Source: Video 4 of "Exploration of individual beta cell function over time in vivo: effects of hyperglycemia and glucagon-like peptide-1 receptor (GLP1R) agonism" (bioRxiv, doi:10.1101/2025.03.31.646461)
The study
The authors transplant mouse pancreatic islets into the anterior chamber of the eye of recipient mice, where they regain blood supply and nerves, and film calcium in individual beta cells through the cornea under isoflurane anaesthesia.

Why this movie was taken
It is the basic demonstration of the in vivo imaging, with no drug given. One islet from an Ins1Cre:GCaMP6f donor sits in the eye of a wild-type mouse; blood glucose was 12-16 mM. Green is GCaMP6f, a calcium sensor made only in beta cells (brighter when calcium rises). Magenta is presumably PA-mCherry, delivered by adenovirus before grafting; it became fluorescent spontaneously in some cells and serves as a position landmark, not a calcium signal. Dark areas inside islets are described as blood vessels. Single panel, one confocal plane, recorded at 3 Hz; the printed clock runs from 0 to 699.30 s (11:39 min). Scale bar 25 µm. Focus was adjusted by hand during recordings.

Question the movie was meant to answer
How does calcium behave over time in the individual beta cells of an engrafted islet in a living mouse, and how does activity in different cells compare in timing and location?

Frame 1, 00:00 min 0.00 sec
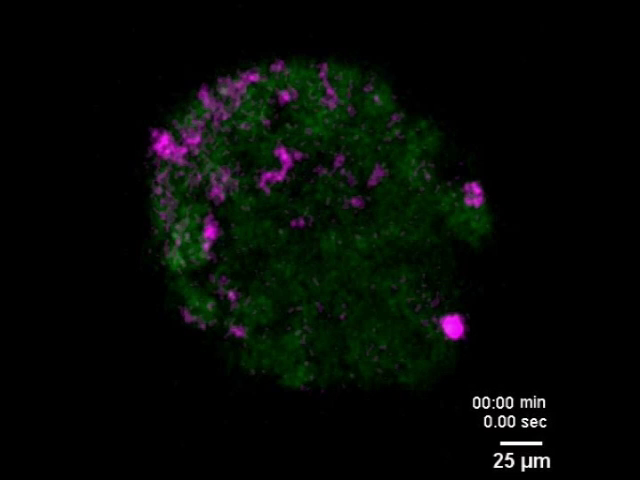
This islet is a graft of mostly beta cells, roughly 190 µm across, living in the fluid-filled front chamber of a mouse's eye and fed by the host's blood. Each beta cell senses glucose by metabolising it: rising ATP closes KATP channels, the membrane depolarises, voltage-gated calcium channels open, and the calcium that enters triggers insulin release. Gap junctions of connexin 36 couple neighbouring beta cells electrically, so in isolated islets calcium often rises and falls in waves shared across many cells. The movie asks whether cells in a living animal behave this way, and which ones fire together, early or alone.

At this moment the beta cells appear to be at low calcium. GCaMP6f is dim and diffuse across the islet, and no cell or group stands out strongly, although the signal is slightly higher along one flank and in a small lobe on the opposite edge. Blood glucose of 12-16 mM should be stimulatory, so this is probably a quiet interval between calcium rises, but one frame cannot separate low calcium from weak sensor expression or depth. The PA-mCherry landmarks lie mainly toward the periphery, perhaps because adenovirus reaches outer cells most easily. Dark gaps among the beta cells may be vessels.

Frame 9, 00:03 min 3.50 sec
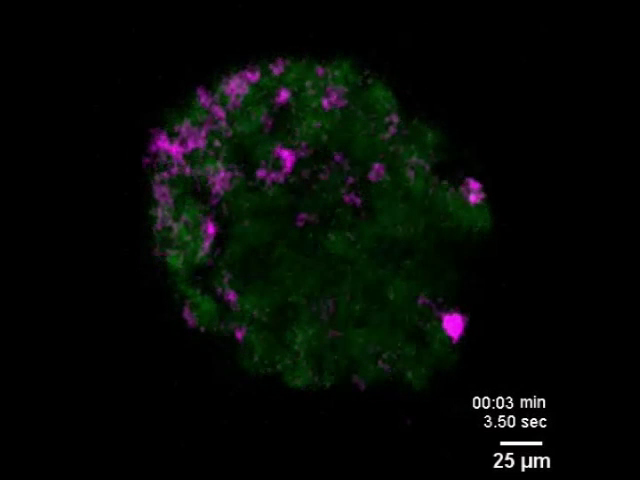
The beta cells stay quiet for these 3.5 seconds: GCaMP6f remains dim throughout the islet, and no cell or group brightens beyond the frame-to-frame flicker. In isolated islets, coupled calcium waves commonly travel at tens of micrometres per second or faster, so a wave that started early in this interval should have covered a good part of the islet by now. None did. The cells are therefore probably still between calcium rises, most of them repolarised with their voltage-gated channels largely closed, a phase that can last from seconds to minutes in islets that oscillate slowly.

The flank that was slightly brighter at the start stays so without pulsing, which fits stronger sensor expression, a shallower position or a raised resting calcium better than a brief burst. The PA-mCherry landmarks change outline within a second, too fast for cells to remodel, so small tissue movements, perhaps from breathing or pulse, and noise are likelier.

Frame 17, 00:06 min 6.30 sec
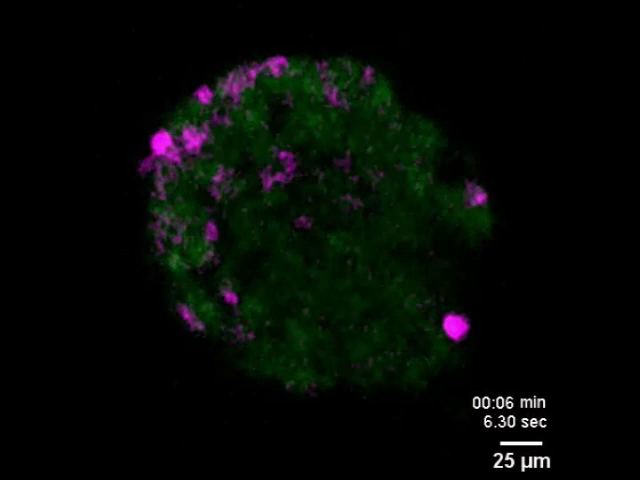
The beta cells stay at low calcium for another 2.8 seconds: GCaMP6f remains dim and patchy, and no cell or neighbouring group rises above the flicker. The quiet interval now exceeds six seconds in stimulatory glucose. That is too long for the gap between the fastest spikes within a burst, but still well within the silent phase of a slow oscillation, when KATP channels are probably open enough to hold the coupled network repolarised.

The one clear change is in the PA-mCherry landmarks. A cell at the islet's outer edge goes from a ragged patch to a bright, compact body, while several interior landmarks fade. mCherry does not report calcium, and cells cannot make or lose that much protein in seconds, so the islet has probably shifted slightly in depth, through tissue movement or refocusing, bringing different parts of these cells into the plane. A calcium rise in a single cell should therefore be trusted only if its landmark neighbours hold steady.

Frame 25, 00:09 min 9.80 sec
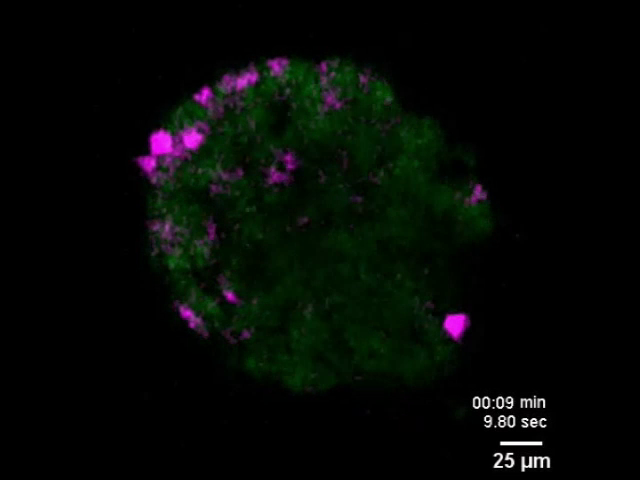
The beta cells remain quiet, so the low-calcium interval now spans nearly ten seconds. GCaMP6f stays dim throughout the islet, and no cell, edge region or patch brightens and holds above the flicker. The lack of even an isolated active cell fits a network still collectively repolarised, since coupling lets silent neighbours draw current from any cell that begins to depolarise. The anaesthetic may contribute: isoflurane is known to blunt glucose-stimulated insulin secretion, probably partly by favouring open KATP channels, but nothing here tests that.

Two PA-mCherry cells beside the bright landmark at the islet edge become more compact, while a small interior landmark fades; the isolated landmark on the opposite edge stays bright. This uneven change still suits a slight shift or tilt of the tissue through the focal plane, plus noise. The landmarks keep their relative positions, so individual beta cells should remain traceable when calcium does rise.

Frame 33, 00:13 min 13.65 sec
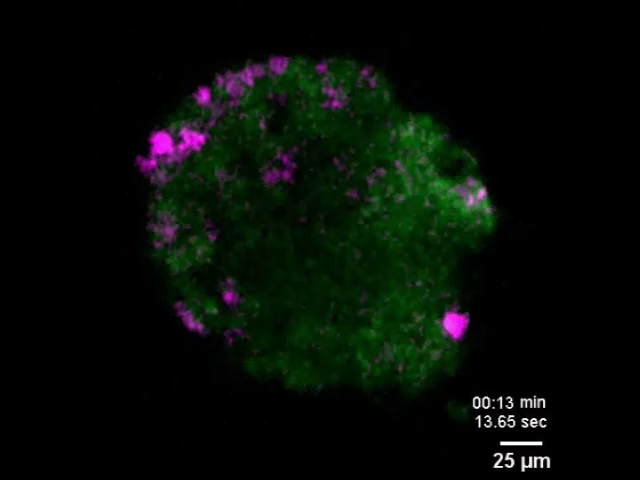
The quiet phase ends: beta cells around the small lobe, on the side opposite the slightly brighter flank, raise their calcium together. They were still dim at 12.60 s, yet by 13.65 s GCaMP6f is clearly brighter in the lobe, the cells beside it and, more weakly, along roughly 100 µm of that side as far as the isolated landmark. That landmark holds its place and brightness, and the opposite flank does not brighten, so a focus shift is an unlikely explanation.

So many cells rising within about a second suggests that KATP closure has brought this region to threshold, opening voltage-gated calcium channels, with depolarisation passing through gap junctions. Such spread would need about 100 µm/s, plausible for electrically coupled islets, though near-simultaneous firing at several sites is possible. The lobe is brightest, so it may lead, but stronger sensor expression could look the same. The far side has not joined yet, perhaps because the wave is still travelling.

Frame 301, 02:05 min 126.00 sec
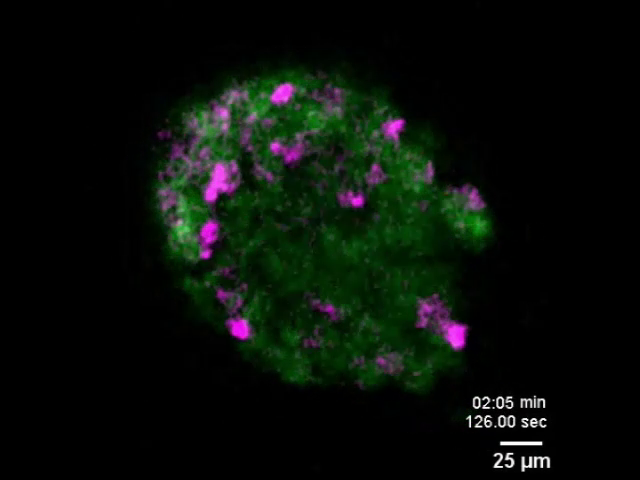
The beta cells now fire as one coupled network in repeating calcium waves, and this frame falls in the silence after the sixth wave since the first rise. The rhythm quickened on the way: the second wave came only about 26 s after the first, the next gaps were 16-19 s, and the last two about 13-14 s. That is fast bursting, too quick for slow oscillations lasting minutes, and it also makes the opening silence look like one long gap in an irregular rhythm. Progressive closure of KATP channels or lightening anaesthesia could speed the bursts, but neither is reported here. Calcium-activated potassium current and recovering KATP current probably end each burst.

In the latest cycle the lobe side rose first, by 119.70 s, while the opposite flank was still dim. The flank joined about a second later, GCaMP6f was high across nearly the whole islet by 121.80 s, and the flank emptied last. This delay fits depolarisation crossing gap junctions at roughly 100 µm/s, within the range measured in mouse pancreas slices (PMC3855743). The lobe side is often first, but at 76.65 s the lobe and the whole upper rim were already active together, with the lower islet still dim. Shifted landmarks show a change of plane since 13.65 s, so the larger signal need not mean more calcium.

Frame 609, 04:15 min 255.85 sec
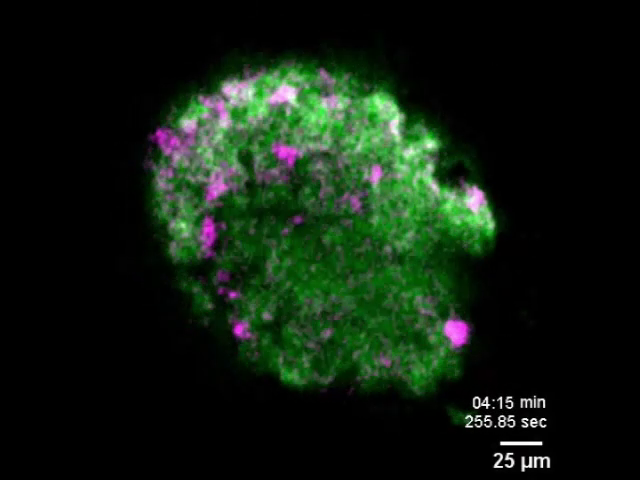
The beta cells keep up their coupled bursting two minutes on, and this frame catches a new wave crossing the islet. Calcium is already high in the lobe, along the neighbouring edge and over the top of the islet, while the opposite flank has barely begun to rise. In the preceding wave the lobe and its neighbouring edge were first, at 240.45 s, and the flank was still partly raised at 245.35 s when much of the lobe side had recovered.

The lobe side usually leads, but not always. At 133.35 s the opposite flank was strongly active, with the lower corner by the isolated landmark rising too, while the top and centre were silent and the lobe was only beginning; a second later most of the islet had joined. At 159.60 s that corner was active alone, more than a second before the lobe side. Waves can therefore start at more than one place on the rim, presumably wherever cells first recover enough to reach threshold and recruit neighbours through gap junctions. A source above or below this plane could also surface at different points.

The period is steady at about 13-15 s over these ten waves. Between waves no cell was seen firing without the islet following. A cell-sized gap beside the flank stays dark even at the wave's peak, fitting a vessel or a cell lacking the sensor rather than a silent beta cell, although low expression could look alike.

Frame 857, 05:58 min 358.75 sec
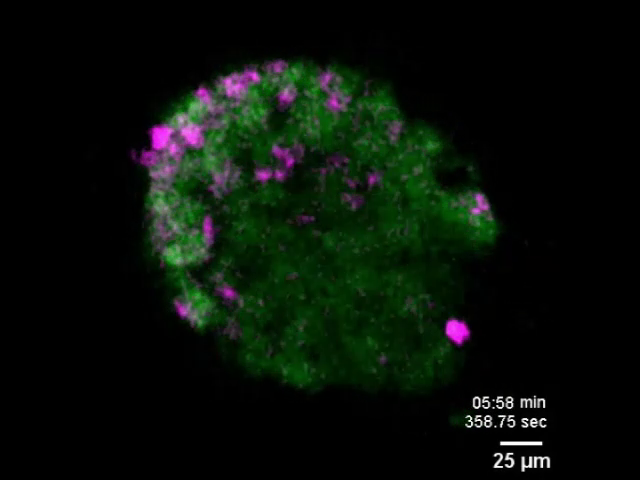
The beta cells are still bursting as one network more than 100 s later, and this frame catches the end of another wave, with calcium lingering mainly in the opposite flank. The islet was silent at 352.45 s. By 354.20 s GCaMP6f was high in the lobe, over the top and along the lower edge, while the flank stayed dim. The flank was joining at 355.25 s, fully active at 356.30 s and still bright at 357.70 s, after the other regions had largely emptied.

The cells therefore seem to burst for similar lengths, about 3-4 s, with the flank shifted later. At 354.20 s a sharp front lay between the active top and the silent flank, so depolarisation probably spreads down the flank from the top. The flank's lower tip stayed dim although the nearby lower edge was active, and it was late in every wave of this interval, by roughly 1-2.5 s. Dark gaps between tip and lower edge, perhaps vessels, may leave few gap-junction contacts, so that the tip has to be reached along the flank.

The period averages about 14 s over these seven waves, wandering between 13 and 15 s without a trend. The lobe side or the edge beside it was among the first to rise in all seven, although the top often rose within the same second.

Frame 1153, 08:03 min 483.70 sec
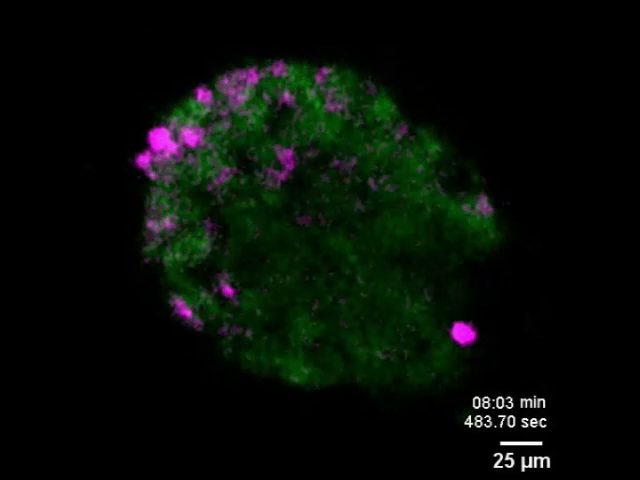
The beta cells still burst as one network two minutes later, and the islet is now quiet again after another complete wave. It was silent at 474.95 s. By 477.40 s GCaMP6f was high in the lobe and over the top, while the opposite flank was dim. The flank was rising by 478.45 s and brightest at 479.50 s, as the lobe side faded, and by 482.30 s calcium had fallen nearly everywhere. The front crossed about 65 µm of flank in roughly a second, again plausible for gap-junction spread.

The route varies from wave to wave. In this wave the lower edge nearest the flank rose late, peaking with the flank. At 419.30 s, by contrast, the lobe and the whole lower islet were active while the top was still dim. At 448.00 s the lower corner by the isolated landmark rose first, before the lobe side, and the rest of the islet followed by 449.75 s. Waves therefore seem able to start on either side of the notch below the lobe, and to travel over the top or through the lower islet, depending perhaps on which cells have recovered most from the last burst.

The nine waves since the last note came 11-16 s apart, averaging about 14 s. Landmarks jumped briefly at 472.15 s without a calcium wave, so tissue movement, perhaps a breath, does not imitate one.

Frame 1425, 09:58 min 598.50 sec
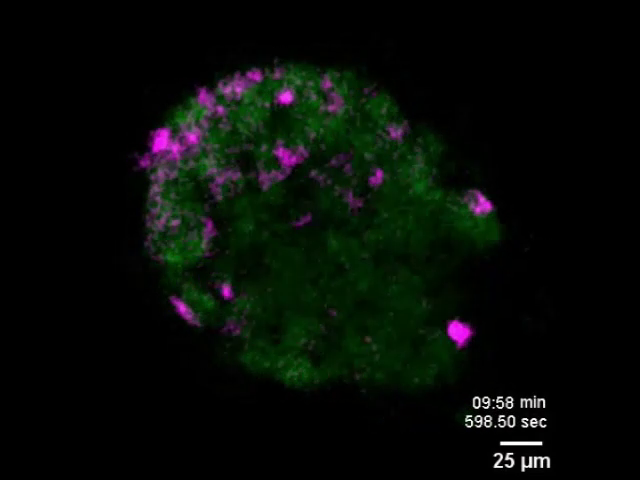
The beta cells still burst as one network, and the islet is again resting after a complete wave, but in these two minutes both the rhythm and the starting point changed. Waves now came about 16-21 s apart instead of about 14 s, and several began in the lower islet rather than the lobe.

At 515.20 s GCaMP6f was high along the lower edge and corner while the lobe, top and flank were silent; the lobe followed at 516.25 s. At 535.50 s a patch of lower edge roughly 40-50 µm wide was active alone, the lobe and lower corner rose at 536.55 s, the top at 537.95 s and the flank at 539.00 s. At 551.60 s the same patch was raised again, nearly 3 s before the lobe side. Landmarks held steady around 535.50 s, so this is not a focus shift. These cells probably reached threshold first and, after a delay, recruited the rest through gap junctions. The slower recruitment suggests a less excitable network, in which a different region can win the race; a change in glucose, anaesthetic depth or an unseen source out of plane could lie behind it.

In the latest wave the lobe, lower edge and corner were all active by 590.45 s while the top and flank stayed dim. Nearly the whole islet was active at 592.20-593.25 s, and the flank was fading last at 595.70 s. The bursts themselves showed no obvious run-down.

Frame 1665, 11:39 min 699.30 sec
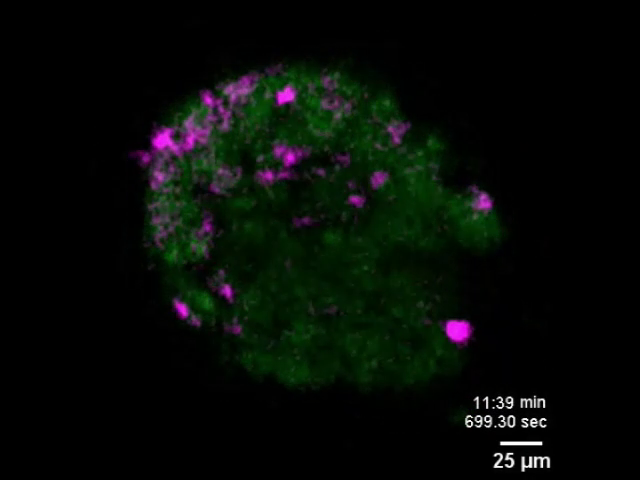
The beta cells are resting after one more coupled wave, and the bursting has lasted to the end of the recording without obvious run-down. At 684.95 s calcium was rising in the lobe and the adjoining shoulder, while the flank and lower edge were still dim. By 686.70 s nearly the whole islet was active. The lobe side had mostly emptied by 688.80 s, the flank was still fading at 690.20 s, and the islet has stayed quiet from about 694 s.

The six waves of this interval came about 15-16 s apart, somewhat quicker than in the previous two minutes, and the lobe side regained much of its lead, although the start still varied. At 607.25 s the lobe and the whole upper rim as far as the flank were active together over a silent lower islet. At 621.95 s the lower corner by the isolated landmark rose with, or slightly before, the lobe. The lower edge that led earlier did not start any of these waves clearly, so its lead looks like a passing state rather than a fixed pacemaker. The lobe side is better read as the likeliest starting region than as the only one. No new wave follows within 14 s, which is not overdue at this pace.

A small GCaMP6f spot just outside the islet brightened with this wave, perhaps beta cells connected out of plane, though scattered light is possible.

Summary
The grafted beta cells worked as one electrically coupled network, firing about 45 calcium waves in 699 s, separated by silence across nearly the whole islet. From other work, glucose metabolism closes KATP channels, depolarisation admits calcium, and connexin 36 gap junctions recruit neighbours; calcium-activated and KATP potassium currents probably end each burst. None of these steps was tested here.

The islet was silent until about 12.6 s; the lobe side then rose by 13.65 s. The next wave came about 26 s later, and gaps shortened to about 13-14 s by 105 s. They stayed at 11-16 s until about 480 s, lengthened to 16-21 s until about 590 s, then settled at 15-16 s. The opening silence was therefore probably an ordinary long interval. Regions stayed active for roughly 3-4 s. The opposite flank typically rose about 1 s after the lobe and its lower tip about 2 s after. Landmarks show focus changes and brief tissue movements, but waves continued through both.

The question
Partly answered. At regional scale the movie is clear: calcium rises and falls repeatedly, nearly all visible beta cells join each wave, and timing differs by place. The lobe and the edge beside it were among the first regions in roughly three quarters of waves, as at 119.70, 354.20, 477.40 and 684.95 s. The order is not fixed: the opposite flank and lower corner were early at 133.35 s, the corner at 159.60 and 448.00 s, and the lower edge at 515.20, 535.50 and 551.60 s. No cell was convincingly seen firing alone; a patch of lower edge was briefly active by itself, but a full wave followed.

For individual cells the answer is incomplete. Boundaries are indistinct, the plane shifted, and only regional signals could be compared, so neither a leader cell nor fixed ranks can be identified. Waves could also start outside this plane.

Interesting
First, the islet has a favoured starting side but no single pacemaker region. All the clear early regions lie on the rim. In isolated islets imaged in three dimensions, leader cells are also peripheral, and the starting place moves between oscillations in just over half of islets (PMC11820133). I am confident of the regional shift, not of its cause. Fast volumetric imaging in vivo, then optogenetic silencing of the lobe side, would show whether another region takes over.

Second, the lower edge led a run of waves between about 515 and 555 s, the same period in which the rhythm slowed and the lobe was recruited 1-4 s later. Lower network excitability could let a different region reach threshold first and slow the spread. Confidence is moderate for the association and low for the explanation. Recording at clamped glucose and steady anaesthetic depth, with small glucokinase-activator steps, would test it.

Third, the flank's lower tip was late in most waves, even when the nearby lower edge was already active, as at 354.20 s. Dark gaps, perhaps vessels, may interrupt coupling and force a detour along the flank. Confidence is moderate for the delay and low for the cause; slower cells or weak expression could also explain it. Vessel labelling in vivo, followed by connexin 36 staining of the same islet, would show whether contacts are sparse there.

